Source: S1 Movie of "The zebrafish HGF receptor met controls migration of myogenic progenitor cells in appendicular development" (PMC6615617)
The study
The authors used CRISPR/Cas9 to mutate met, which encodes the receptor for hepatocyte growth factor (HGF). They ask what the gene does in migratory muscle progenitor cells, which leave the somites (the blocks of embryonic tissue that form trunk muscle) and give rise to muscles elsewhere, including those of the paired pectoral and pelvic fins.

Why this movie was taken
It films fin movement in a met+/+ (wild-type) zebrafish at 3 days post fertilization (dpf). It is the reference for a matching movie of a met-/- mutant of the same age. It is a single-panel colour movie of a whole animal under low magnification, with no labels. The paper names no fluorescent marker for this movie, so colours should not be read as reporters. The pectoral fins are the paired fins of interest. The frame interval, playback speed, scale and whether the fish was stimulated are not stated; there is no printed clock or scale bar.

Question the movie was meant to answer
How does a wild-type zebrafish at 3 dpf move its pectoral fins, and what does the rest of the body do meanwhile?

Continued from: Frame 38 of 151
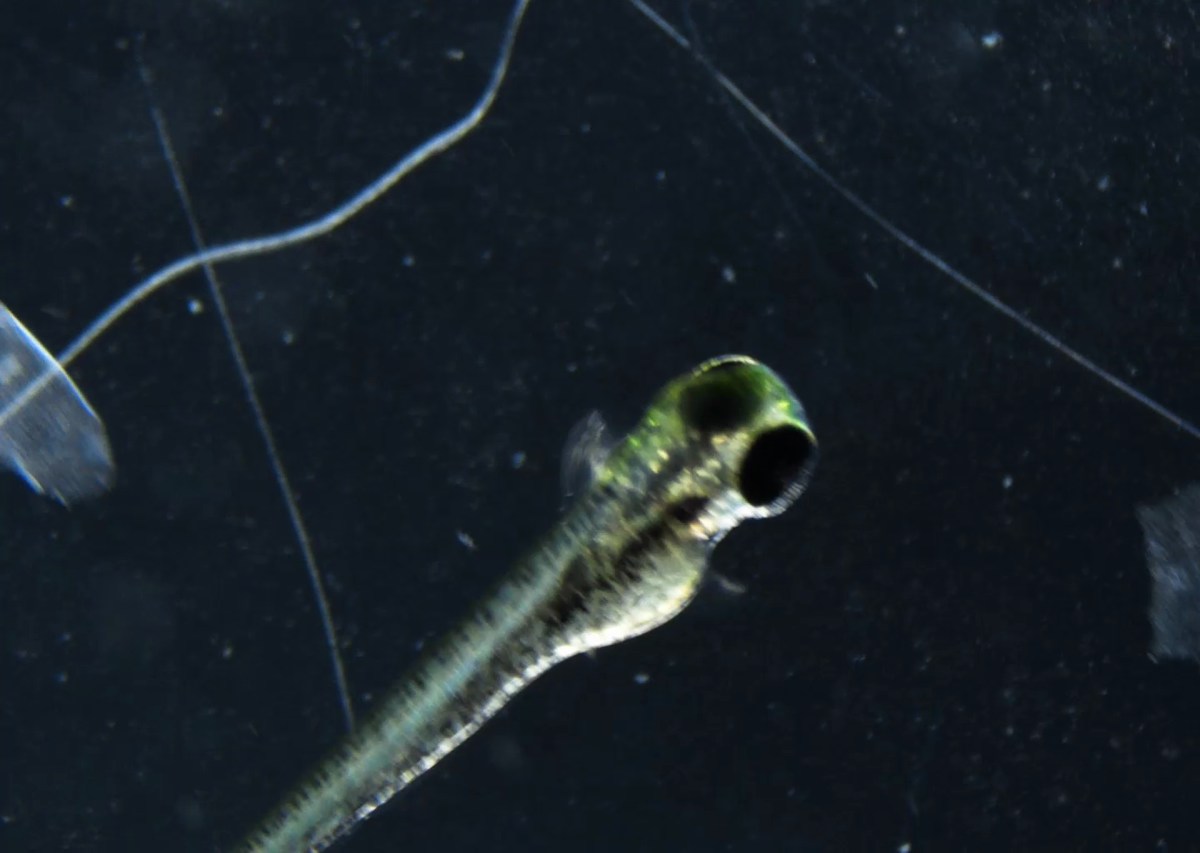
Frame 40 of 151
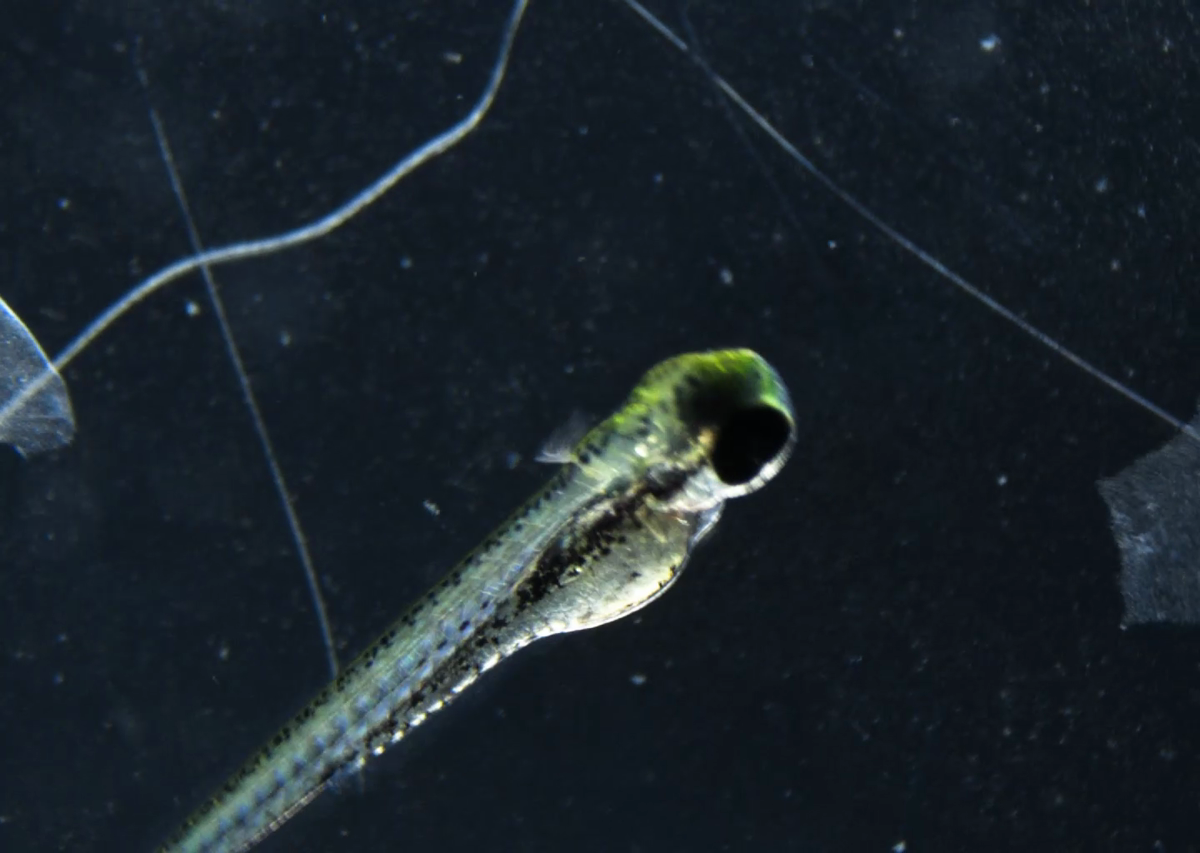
The larva is pushed toward its back and rolls further onto its side, then nearly stops while at least one pectoral fin keeps working. The far eye becomes largely hidden and more flank and yolk face us. Loose membranous fragments shift the same way, while most fibres and specks barely move. This supports the surge suggested at frame 38, probably confined to part of the water. The tail-ward trunk travels somewhat farther than the head but stays straight, so passive turning explains this better than somite-driven bending, although the tail tip is still out of view.

By the end, flank melanophores are sharp again, yet the back-side fin has gone from a broad, raised fan to a soft, narrower blade angled tailward. Abductor and adductor muscles are therefore probably still moving it. The belly-side fin draws in and is no longer clearly visible, either folded or hidden by the roll. Because both fins become less extended here, this interval adds no support for left-right alternation.

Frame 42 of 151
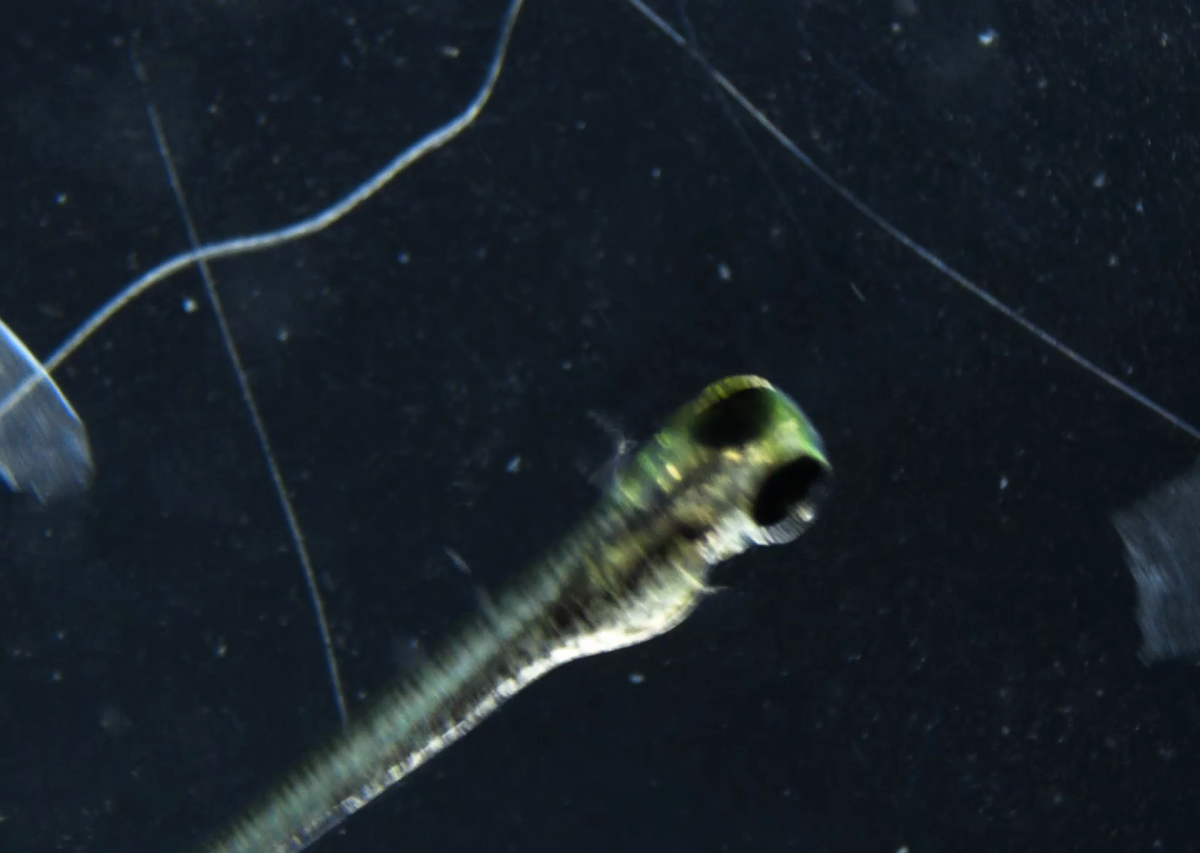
The larva is carried belly-first and rolls partway back toward a back-up posture, while its pectoral fins probably keep beating. The second eye comes into clear view late, after the body has already started to shift. Loose membranous fragments move the same way, but less far, and the fish makes no clear headward progress. A returning surge of water therefore explains the travel best. The somites are not visibly bending the trunk, though the tail tip is out of view.

The belly-side fin reappears beyond the front of the yolk before the roll becomes obvious, then shows as a thin blade. Its abductors have probably swung it outward, which makes folding a likelier reason for its disappearance at frame 40 than concealment by the roll. The back-side fin changes from a soft fan to several faint, raised streaks, consistent with another stroke. Whole-body blur keeps that uncertain, and seeing both fins extended does not settle whether they alternate.

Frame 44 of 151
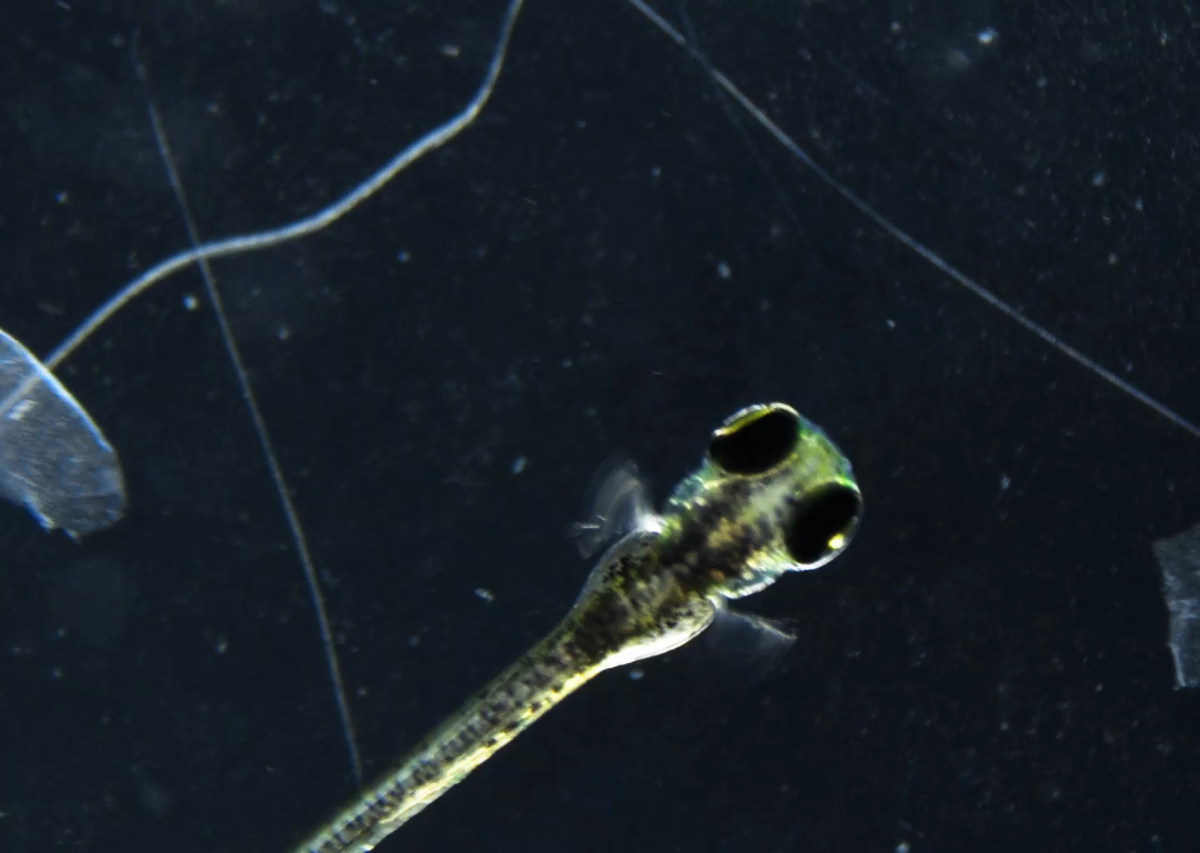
The larva settles into a nearly back-up posture while its fin muscles keep driving fast strokes. Both eyes now flank the head, and the dorsal melanophores sharpen as the body slows. The former back-side fin (its left, if the image is not mirrored) spreads into nested arcs, then a differently shaped fan. The opposite fin is folded or hidden at first, then stands out with a crisp leading edge and a faint fan behind it. One fin out while its partner is not visible fits alternation, but both are extended at the end, so the phase remains unsettled.

This view strengthens the case for fins acting without the trunk: left-right somite bends would now lie largely in the plane we see, yet the visible trunk stays straight. The tail tip is still out of view. Loose membranous fragments now travel about as far as the head, so water probably still carries the larva, though fin torque could contribute to the roll.

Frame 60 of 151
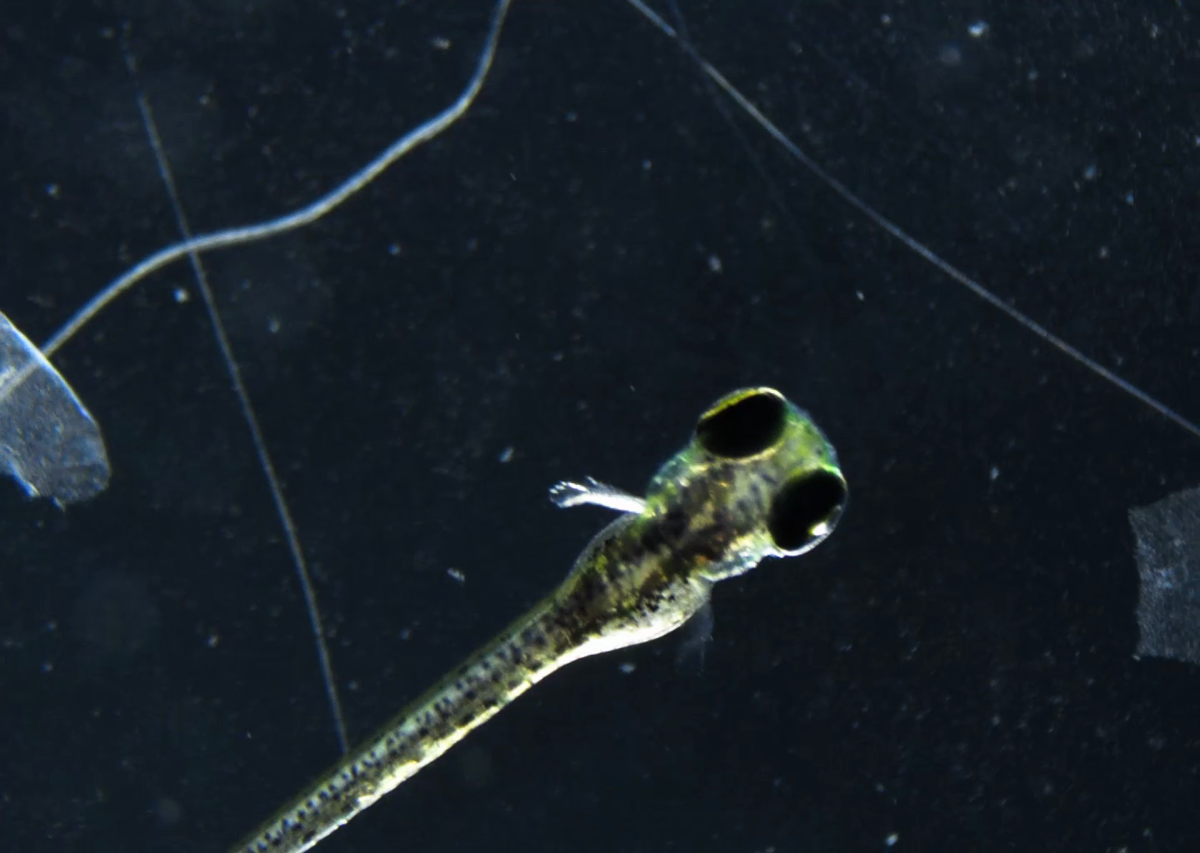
The larva ends its bout of fin beating and enters a pause. Early on, the fin muscles are still cycling: the left fin (assuming the image is not mirrored) swings forward at frame 47 while the right folds from view, both stand out at 48, and both fan again at 49. The blur fades at frame 50, and by about 51 both fins hold their pose, so the bout has lasted from about frame 25 to frame 50.

The body meanwhile rolls to expose the left flank, then rolls back by about frame 55. The loose fragment makes a matching excursion while the dish marks stay nearly still, so another surge of water probably caused this. The fins change appearance only with the roll: the left turns from a broad faint fan to a narrow blade with a crisp, crinkled margin, and the right becomes faint beside the yolk.

The slow drift shared with surrounding debris does not make the fins flap, which supports muscle-driven strokes earlier. Motor drive has probably fallen, although weak abductor tone or passive stiffness could hold the fins out. The visible trunk remains straight, so no swimming bout accompanies the stop. The opposed positions at frame 47 fit left-right alternation, but other frames do not settle the phase.

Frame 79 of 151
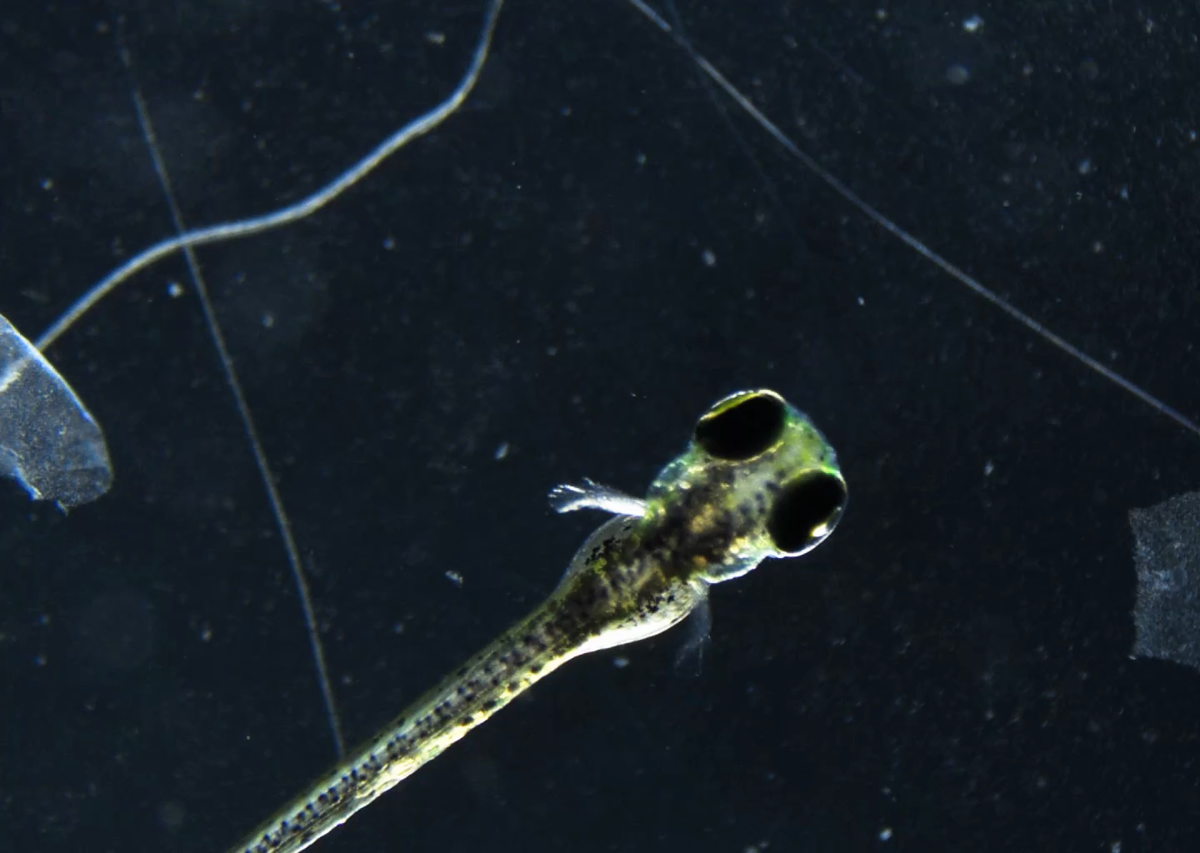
The larva stays in its pause: both pectoral fins remain held out from the body, with no recognisable stroke, and no somite-driven bend appears in the visible trunk. The body does rock slowly about its long axis. It first turns the right flank and yolk toward us, then rolls to a more symmetrical back-up view that shows both sides of the yolk, and partly returns. Loose membranous fragments on either side of the fish drift out and back in step, so gentle water movement probably drives the rocking.

The fins' apparent changes follow this roll. The left fin looks narrow, then broad, then narrower, while the right emerges beside the yolk and fades again; changing view or slight passive bending explains this better than alternating abductor and adductor contraction. Such mild rocking evidently does not trigger a visible righting stroke. Steady abductor tone and passive stiffness remain equally plausible reasons the fins stay extended, and quick strokes between sampled frames could be missed.

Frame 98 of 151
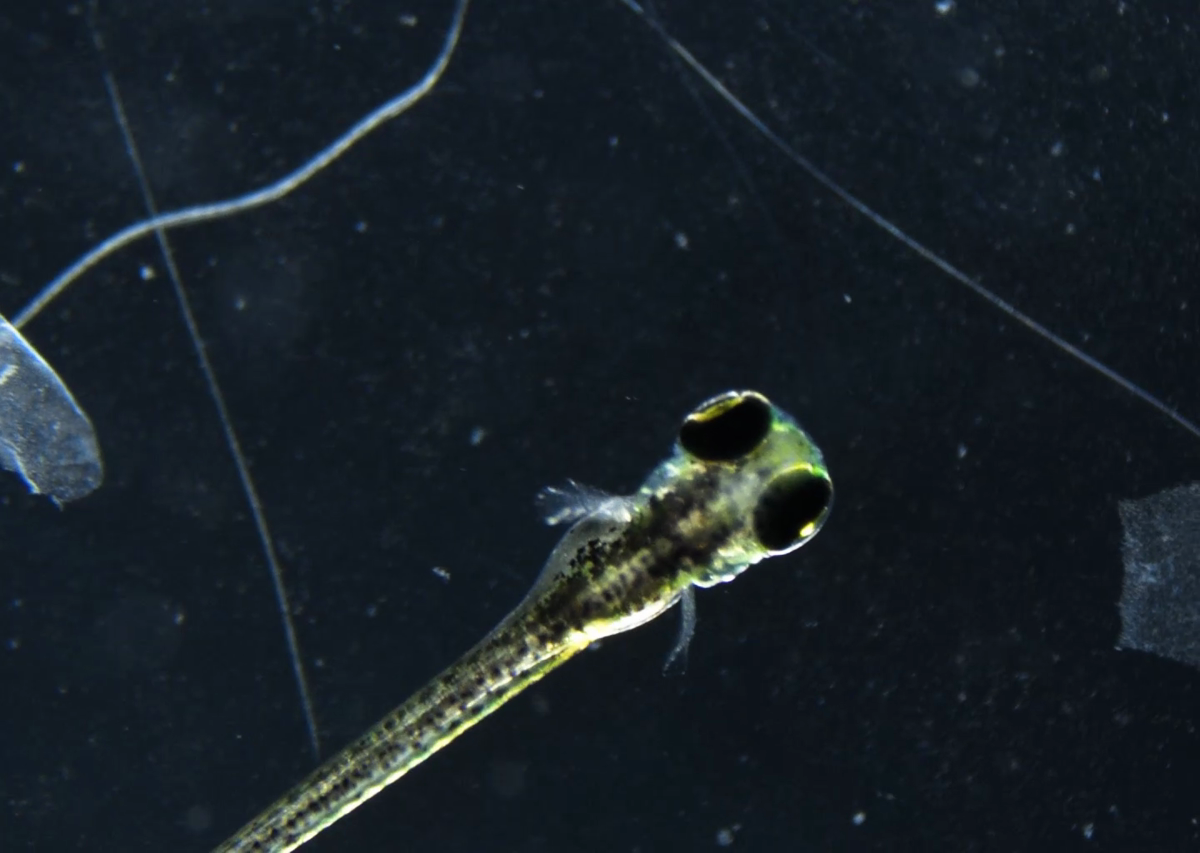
The larva's pause continues: its fin muscles produce no recognisable stroke, and no somite-driven bend appears in the visible trunk. The body rocks slightly toward its left side, exposing a little more right flank and yolk. It then rolls slowly the other way through a more symmetrical back-up posture, until more of the left yolk bulge shows.

Both fins go with that roll as though fixed to the body. The left fin opens from a bright, narrow blade into a fainter, broader fan, while the right narrows from a faint sheet to a sharper edge. These opposite changes, gradual and without stroke blur, fit one fin turning face-on as the other turns edge-on. They strengthen the frame 79 reading of a view change over alternating muscle contraction, although a small postural adjustment is possible.

Loose fragments on both sides rise and fall with the larva, so residual water movement probably drives the roll. The dish also moves once, between about frames 92 and 96, slowly and by only about a quarter of an eye's length, and no visible stroke follows. A displacement this gentle evidently does not start a bout, which is compatible with the abrupt push and reversal at frames 21-28 having helped to start the first one.

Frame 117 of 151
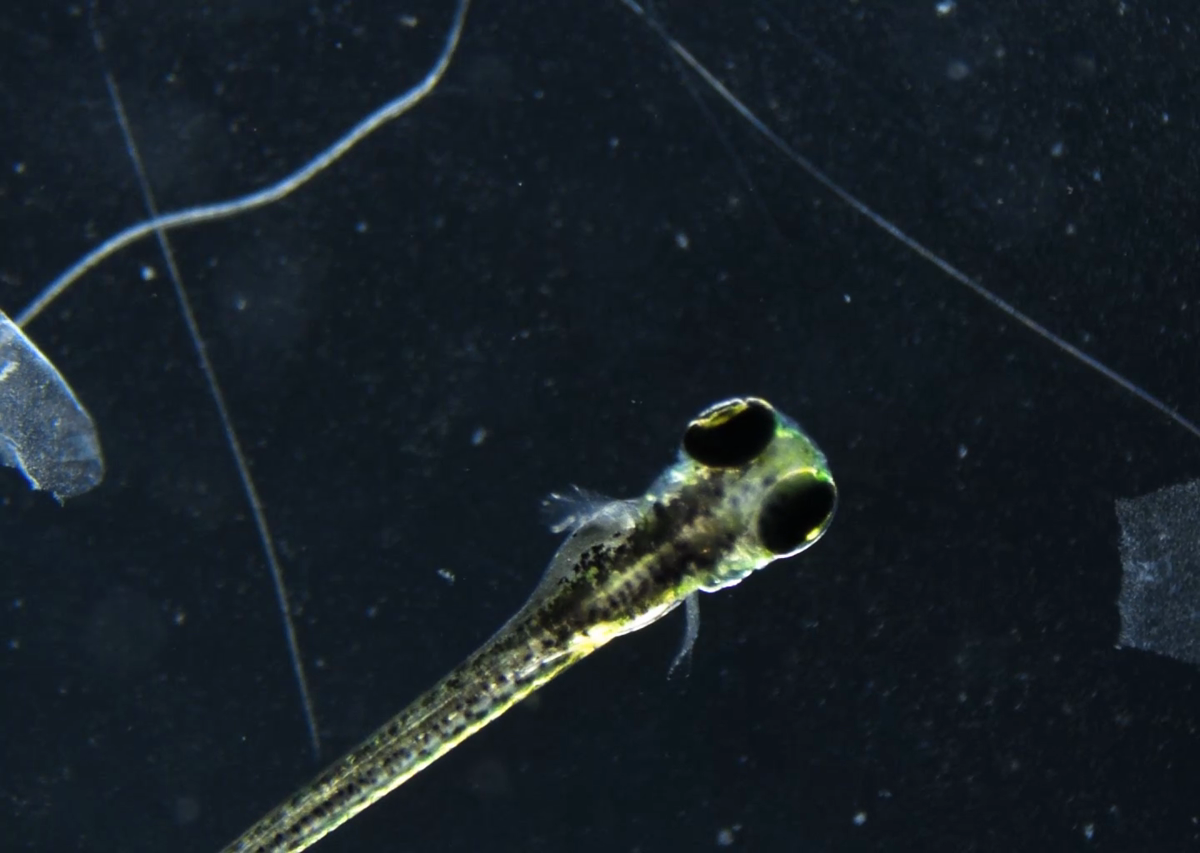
The larva's pause goes on. Neither fin makes a recognisable stroke, and the somites do not visibly bend the trunk. The body goes through one more passive rocking cycle: it rolls fairly quickly to expose more right flank and yolk, lingers there, then turns back more slowly, ending slightly past its starting posture with more left yolk showing. Loose membranous fragments on both sides shift and return with it while the dish marks stay still, so water moving within the dish probably drives this cycle.

The fins behave as fixed attachments. As the body rolls, the left narrows to a bright blade while the right broadens and fades, and both then reverse. When the body regains nearly the same tilt at about frame 111, both fins look almost as they did at frame 98. Repeated contraction would be unlikely to match roll angle so closely. The fin muscles are therefore probably quiet or holding steady tone, though brief strokes between samples could be missed.

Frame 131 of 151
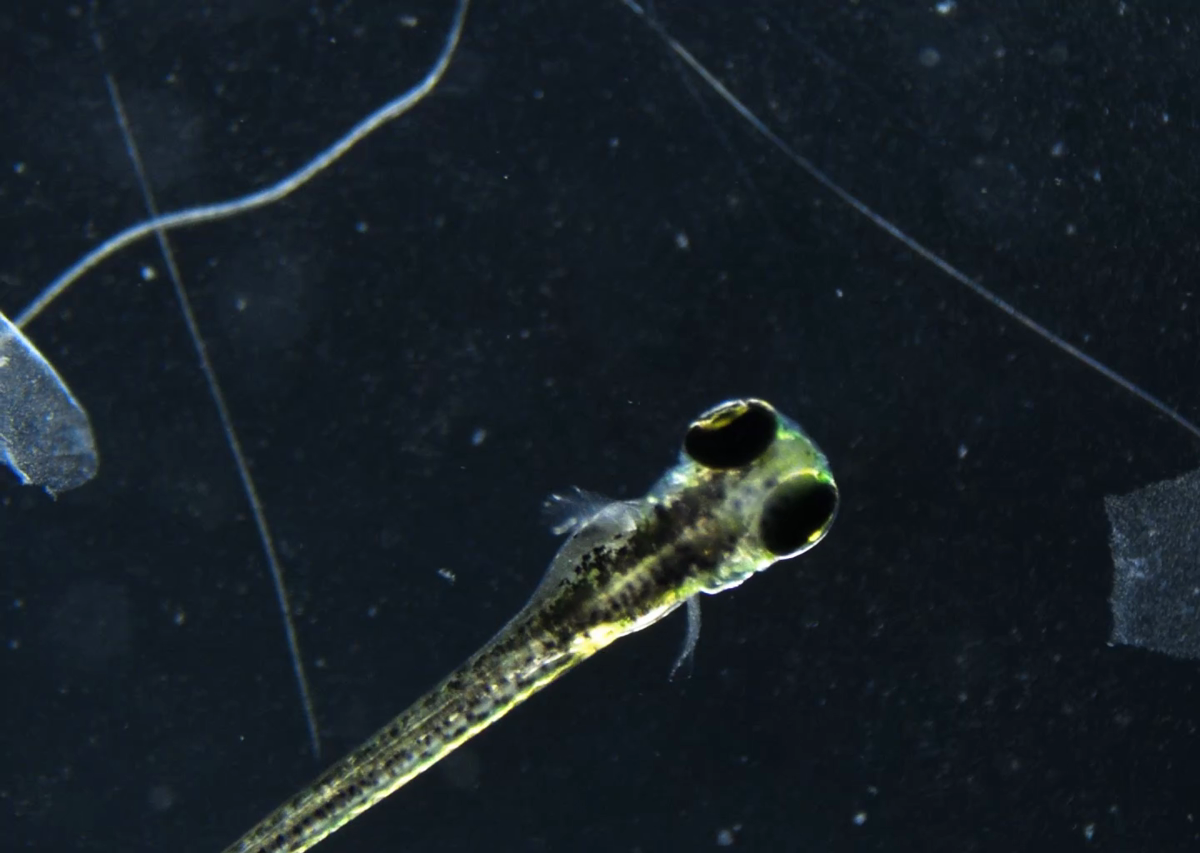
The larva remains in its pause: neither pectoral fin makes a recognisable stroke, and the visible trunk stays straight. The left fin keeps the same crinkled outline and the right the same narrow, tailward-curved blade, with both bases at a nearly constant angle to the body. Around frame 124 the larva shifts and rolls slightly, exposing a little more of its right yolk, then mostly returns. The membranous fragments on both sides shift the same way and come partly back, so a weakening water movement remains the likely cause.

The pause has now lasted from about frame 51, just over half the movie, so this wild-type larva has beaten its fins in a bout of about 25 frames and then rested for about 80. Intermittent motor drive explains this better than any muscle failure, since both fins beat earlier. For the met mutant comparison, extended but motionless fins are therefore not a defect in themselves; the informative difference would be missing or weakened strokes when a bout is due.

